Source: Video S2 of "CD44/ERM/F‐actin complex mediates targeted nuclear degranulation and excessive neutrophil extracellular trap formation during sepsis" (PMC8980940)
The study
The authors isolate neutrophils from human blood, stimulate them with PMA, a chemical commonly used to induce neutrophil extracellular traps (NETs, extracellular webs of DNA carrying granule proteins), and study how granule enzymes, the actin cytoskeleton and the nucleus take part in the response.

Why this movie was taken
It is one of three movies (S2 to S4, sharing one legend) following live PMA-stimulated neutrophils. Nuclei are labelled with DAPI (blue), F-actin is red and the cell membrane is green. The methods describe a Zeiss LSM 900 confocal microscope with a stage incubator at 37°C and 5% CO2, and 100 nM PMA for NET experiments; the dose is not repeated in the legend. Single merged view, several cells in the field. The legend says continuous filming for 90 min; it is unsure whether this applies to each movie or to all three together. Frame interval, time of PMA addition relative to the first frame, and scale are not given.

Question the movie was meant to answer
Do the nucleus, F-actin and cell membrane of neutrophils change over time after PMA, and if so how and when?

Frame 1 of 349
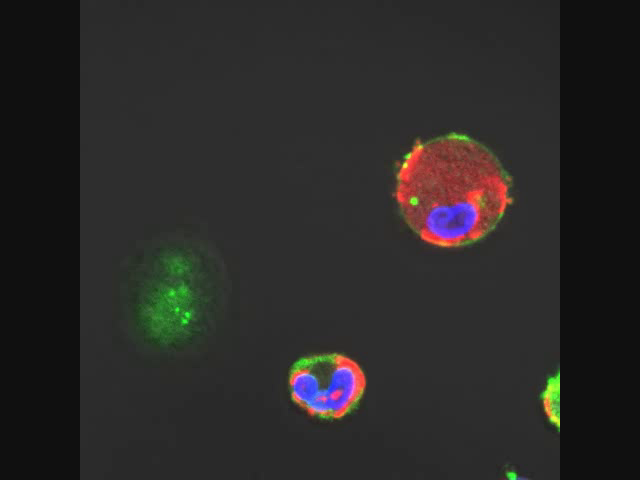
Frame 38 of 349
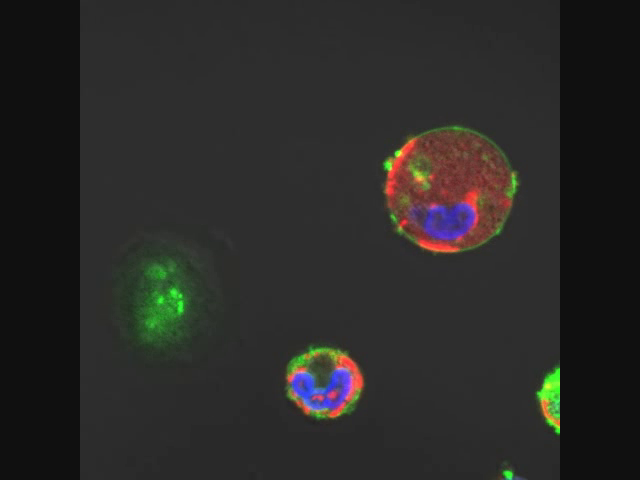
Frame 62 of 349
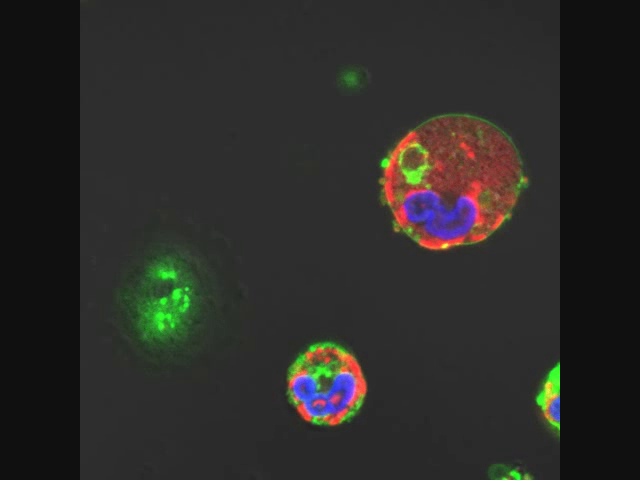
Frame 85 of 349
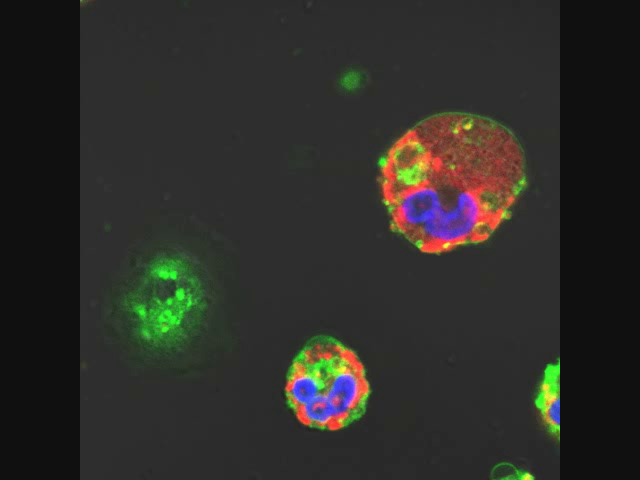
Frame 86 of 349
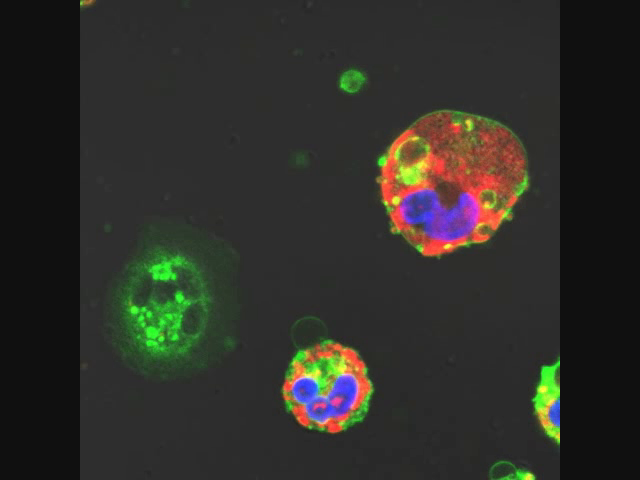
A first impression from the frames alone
The cell that excludes DAPI and F-actin label takes a different route and its surface fails first. Seen: this cell shows membrane label but essentially no F-actin label and almost no DAPI; it is spread with a skirt, rounds and smooths (219-249), swells, and its margin fails at about 299-308. The labelled cells keep compact bodies with strong F-actin label and do not rupture. Established: DAPI enters intact live cells poorly, so strong label can mark compromised or dye-permissive membranes. Inference: the unlabelled cell may be the one least perturbed at the start, with its path closer to the native PMA response, while well-labelled cells may be partly permeabilised or actin-stabilised by the probe. If so, choosing cells by label could bias conclusions about actin and nuclear order.

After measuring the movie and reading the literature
Dye-excluding neutrophil follows textbook NET route, ruptures first
In one field of three measured cells, the single cell that took up neither the DNA dye nor the actin dye is a real multi-lobed neutrophil that swells, rounds up and bursts in the known way, while its two dye-labelled neighbours lose their surfaces later, in the paper's next movie.

Limits first: this is one unlabelled cell against two labelled cells in one field. The only other PMA field, S1, did not confirm the order of rupture when measured. Whether dye uptake predicts a cell's route cannot be tested here.

The first reader saw that one cell carries membrane dye but no DNA or actin label and that its surface fails first. Within S2 that is real. Its red and blue stay within a few grey levels of background while labelled neighbours approach saturation. After frame 245 it becomes a smooth circle, grows by about a quarter by frame 293, and collapses to a ragged edge between frames 301 and 302, one real time point.

Two parts need correcting. The early 'skirt' is largely blur: this cell's edge sharpens only about frame 268, when its neighbours do not refocus. And the labelled cells do rupture. S3 and S4 continue the same field. In S3 both labelled nuclei swell to fill the cell, the rim breaks up and chromatin spreads past it, roughly 30 time points later and gradually, though fading of the labels makes the timing approximate.

The continuation also identifies the cell. Dark lobes in its membrane channel swell and merge. In S4 the blue channel is suddenly brightened about fivefold everywhere, and its two large bodies show as DNA. Corrected for shared grey light, blue in the nuclear patch stays near zero until rupture, rises clearly soon after, and reaches about 10 grey levels late in S3; a start during rounding is not excluded. The simplest account is a neutrophil whose membrane kept DAPI out until it broke. Its path matches published PMA NETosis filmed with permeant dyes (PMC6138659), so only the label comparison is new.

The stronger claim, that labelling marks compromised cells or alters their route, is not established. Rupture times vary widely between neutrophils, and a DAPI-positive cell without PMA stays intact in S6. Missing actin label may reflect early actin loss, since the cell stays without red even after bursting.

S1 raises a separate question. One cell, in focus and nearly free of red, fills with red over several time points while its neighbour's red is steady. Probe entry and true actin assembly both fit, and the paper gives no live-labelling recipe to decide.

Neither the text passages, the legends nor the six figures mention the unlabelled cell. A permeant and an impermeant DNA dye, scored against rupture time over many cells, would settle the matter.

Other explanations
(A) Another cell type: about 3%. Against: several lobes merging, DNA in both lobes.
(B) Out of focus, so labels missed: about 5% as a full account. For: blurred until about frame 256. Against: sharp from 268 on, still without actin label and with only a trace of blue.
(C) F-actin already disassembled, explaining missing red alone: about 40%. For: early F-actin loss is published and red stays absent after rupture. Does not explain missing DAPI.
(D) Earlier rupture is chance variation unrelated to label: about 65%. For: wide spread of timing in print; n = 1 against 2; in S1 the labelled cell's rim coverage already declines gradually (0.47 at frame 125, 0.38 at 173, 0.30 at 197) while the DAPI-negative cell fails around 167-203, so no order can be read.
(E) Probes or light damage labelled cells or stabilise their actin: about 25%. For: the 2 labelled cells keep an actin-rich rim and never become smooth circles. Against: 1 of 1 DAPI-positive cell without PMA (S6) stays intact, though illumination may differ.
(F) Splice or display change produces the rupture: under 2%. Neighbours do not change at frames 301-302 and the new shape persists.

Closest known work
Nearest, PMC6138659 (opened; human neutrophils, 100 nM PMA, Hoechst, PKH26, SiR-actin): lobed nucleus, chromatin expansion with rounding, rupture at maximum circularity (about 116 min on average), actin disassembled by 90-180 min. Same: the unlabelled cell's whole sequence. What is left as new: only that, in one field, a cell excluding DAPI and actin probe ran this sequence and ruptured before two labelled neighbours.
PMC7502743 (opened): actin disassembly precedes other NETosis events and timing varies widely between cells; nothing on dye exclusion.
PMC10418979 (opened): spreading, nuclear swelling, burst; fixed, permeabilised cells.
PMC7132277 (tried; not available).
PMC6823194 (not opened; listing only): blue and long-wave UV light induce NETs, a possible light confounder.
Searches on impermeant dye entry or label bias gave no title or opening describing this comparison.

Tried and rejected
S1 as a repeat of the rupture order: withdrawn after measurement; rim coverage is gradual, masks touch from about frame 83, and the upper cell is cut by the image edge and is red-filled when it fails. Focus as sole cause of missing label: rejected for frames 268-349. Focus as cause of red entry in S1: rejected, in focus at frame 47 with no red. Different cell type: rejected. S4 blue jump as dye addition: rejected as main cause, similar factor everywhere. My first reading that blue was already rising during rounding: weakened, because red in the same patch rose equally; after correction a clear rise starts only after rupture. Green bleed-through: green falls while blue rises. S3 and S4 as independent repeats: rejected. Early area growth as spreading: not relied on. Minutes are inferred only.

